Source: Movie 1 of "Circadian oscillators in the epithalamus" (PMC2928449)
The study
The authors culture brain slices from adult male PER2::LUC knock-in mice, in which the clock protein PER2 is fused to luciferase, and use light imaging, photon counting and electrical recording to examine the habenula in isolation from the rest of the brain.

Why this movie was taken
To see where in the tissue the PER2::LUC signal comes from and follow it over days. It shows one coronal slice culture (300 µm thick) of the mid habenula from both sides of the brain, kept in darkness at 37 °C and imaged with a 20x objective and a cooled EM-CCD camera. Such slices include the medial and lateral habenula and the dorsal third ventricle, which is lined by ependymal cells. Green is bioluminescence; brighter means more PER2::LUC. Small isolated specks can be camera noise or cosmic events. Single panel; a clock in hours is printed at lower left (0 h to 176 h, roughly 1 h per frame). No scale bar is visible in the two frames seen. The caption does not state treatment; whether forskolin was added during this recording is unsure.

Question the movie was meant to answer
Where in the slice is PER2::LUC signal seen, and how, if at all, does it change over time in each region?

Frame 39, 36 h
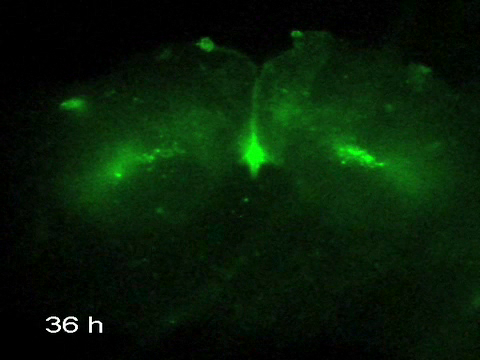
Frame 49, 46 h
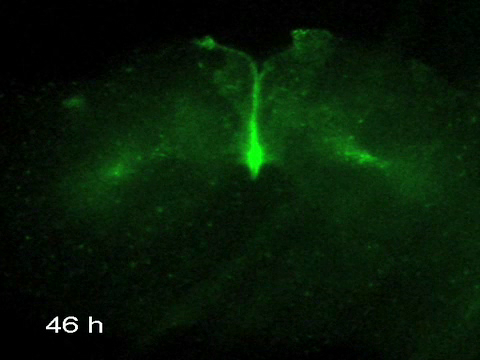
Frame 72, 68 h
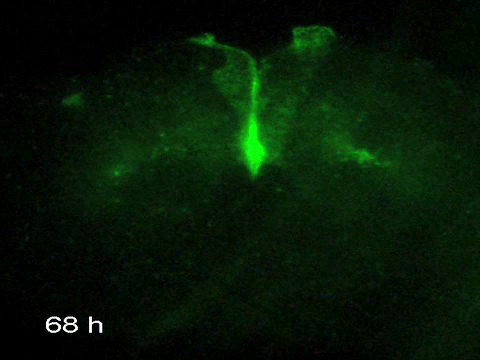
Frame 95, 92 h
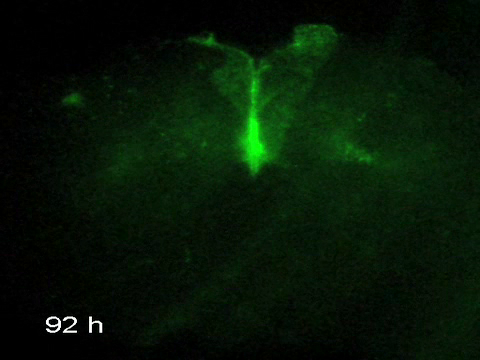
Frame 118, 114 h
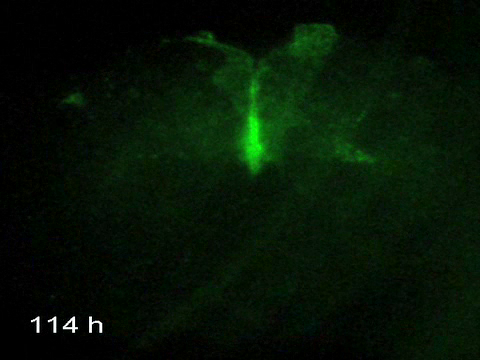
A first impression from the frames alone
The two lateral habenulae drift out of phase, as if running at different periods. Seen: both clusters peak together near 36 and 56-58 h. Beads on one side then peak near 80, 98-100, 120 and 142-144 h, against about 84, 102-104, 126-130 and 150-156 h on the other. From the noted peaks, mean intervals are about 21.4 h and 23.4 h over five cycles. Inference: a steadily widening gap fits different periods with weak coupling better than a fixed lag or a depth difference. The outer part of the leading nucleus was still in step near 102 h, so local cell groups rather than whole nuclei may be the units. Few dim beads carry the late phases, and one slice cannot show true left-right asymmetry.

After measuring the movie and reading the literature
Some left habenula cells lead; drift is unproven
In one brain slice, 15 bright spots in the inner left habenula peak on average about 5 hours before 14 spots on the right, but a steadily growing gap between two whole nuclei running at different periods is not shown.

The lateral habenula glows on both sides as bright beads, probably single cells, over a diffuse haze. The first reader saw the sides agree early and then drift apart, and inferred different periods. The test that claim needs, a bead-level gap that grows, does not support it. Across five cycles the gap is 2.9, 7.3, 4.8, 4.7 and 6.7 h, a change of 0.5 h per cycle with limits of -2.0 to 2.3. Bead intervals are 21.8 h (11 inner-left beads) and 23.3 h (7 right beads), p=0.215. The limits still allow a modest drift.

What is seen is a lead. Fifteen inner-left beads peak before 14 right beads in 5 of 5 cycles, by 5.3 h on average, p=0.004 when bead labels are shuffled. Random halves of the left group differ by 3.4 h or less in 95% of splits. The region was chosen because the lead was noticed there, no single cycle is significant alone, and all 30 left beads give 3.6 h, p=0.079. So the count is suggestive, for one slice.

The summed signal does seem to widen, to about 11 h, but it rests on few cells. Four beads are brightest at five inner-left peaks. Masking them moves 3 of 5 peaks, while random masks move none; masking four right beads also moves 2 of 5. Whole-nucleus timing is less certain. Outer-left tissue peaks with the right for three cycles, to about 104 h. After that its timing depends on how scattered light is removed, and none of its five beads has a later peak.

Other limits: the field jumps near 36 h, so the first cycles could not be used bead by bead. Thirteen spots in the supposed blank region pass the same bead rule and two look rhythmic. There is no second movie.

The best reading, partly inferred, is an early local cell group within a general scatter of noisy cell clocks. Cause, coupling and left-right generality are untested. All five figures and three supplementary figures were viewed. Figs 3F and 4E plot the scatter, and the text suggests isolated groups of LHb cells, but nothing found there compares the sides. The same group reported desynchrony in hypothalamic cells; few cycles exaggerate period differences. Raw counts from many oriented bilateral slices would decide it.

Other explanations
1. The two nuclei, or the two bead groups, run at different periods so the gap grows. For: the summed gap widens from -2 to 11 h; mean intervals 21.8 against 23.3 h. Against: bead-level widening 0.50 h per cycle, interval -2.0 to 2.3; intervals overlap, p=0.215; outer left stays with the right for three cycles. The interval is too wide to exclude a modest drift of up to about 2 h per cycle. About 0.15.
2. Pure random scatter of cells, sampled through a few bright ones. For: four beads dominate five peaks and masking them moves 3 of 5; post hoc region. Against: label permutation p=0.004 and random-half spread of only 3.4 h. About 0.2.
3. Scattered or ependymal light delaying late peaks in ROI means. For: blank tissue peaks at 60, 83, 105, 131, 156 h, and regressing it out moves outer left from 130 to 118 h. Against: unit subtraction leaves 128 and 127 h, and the inner-left lead uses local background. Blank light may itself be scattered LHb light, so regression may over-subtract. Contributor, not the whole cause; about 0.04 alone.
4. Registration or compression artefact. Against: the shift precedes the divergence; the blocky-frame interval is 15 frames. About 0.01.

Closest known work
PMC2928449 (source, opened): nearest; single LHb cells in such slices with later phase spread. Left as new: a lead of one side's inner beads over the other side in one slice.
PMC2745382 (opened at passages): same group; hypothalamic cells synchronized at day 2, desynchronized by day 5. Same mechanism, other nuclei, no side comparison in the passages read.
PMC3315561 (opened at passages): dissociated fibroblasts, periods 22.5-27.0 h, between-cell SD 0.77 h, within-cell SD 1.96 h; short records overestimate heterogeneity.
PMC10073201 (opened at passages): weakly coupled brainstem oscillators with drifting phase; a surgically disconnected NTS runs faster than the connected one. Closest side difference, but made by cutting.
PMC8831701 (opened at passages): habenula clock review; no left-right drift in the passages found.
PMC3591715 could not be opened.

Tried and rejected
My first conclusion, that the lead is only chance sampling of a few beads, was weakened by the pooled bead permutation. A seven-bead hand-picked period test (p=0.62) was replaced by all detected beads with usable intervals. Single-bead cosine fits are weak (R2 mostly below 0.6). Registration of bead patches was unreliable because beads change. Outer-left agreement after about 104 h was dropped as insecure. A left-right literature search found only a surgical case.

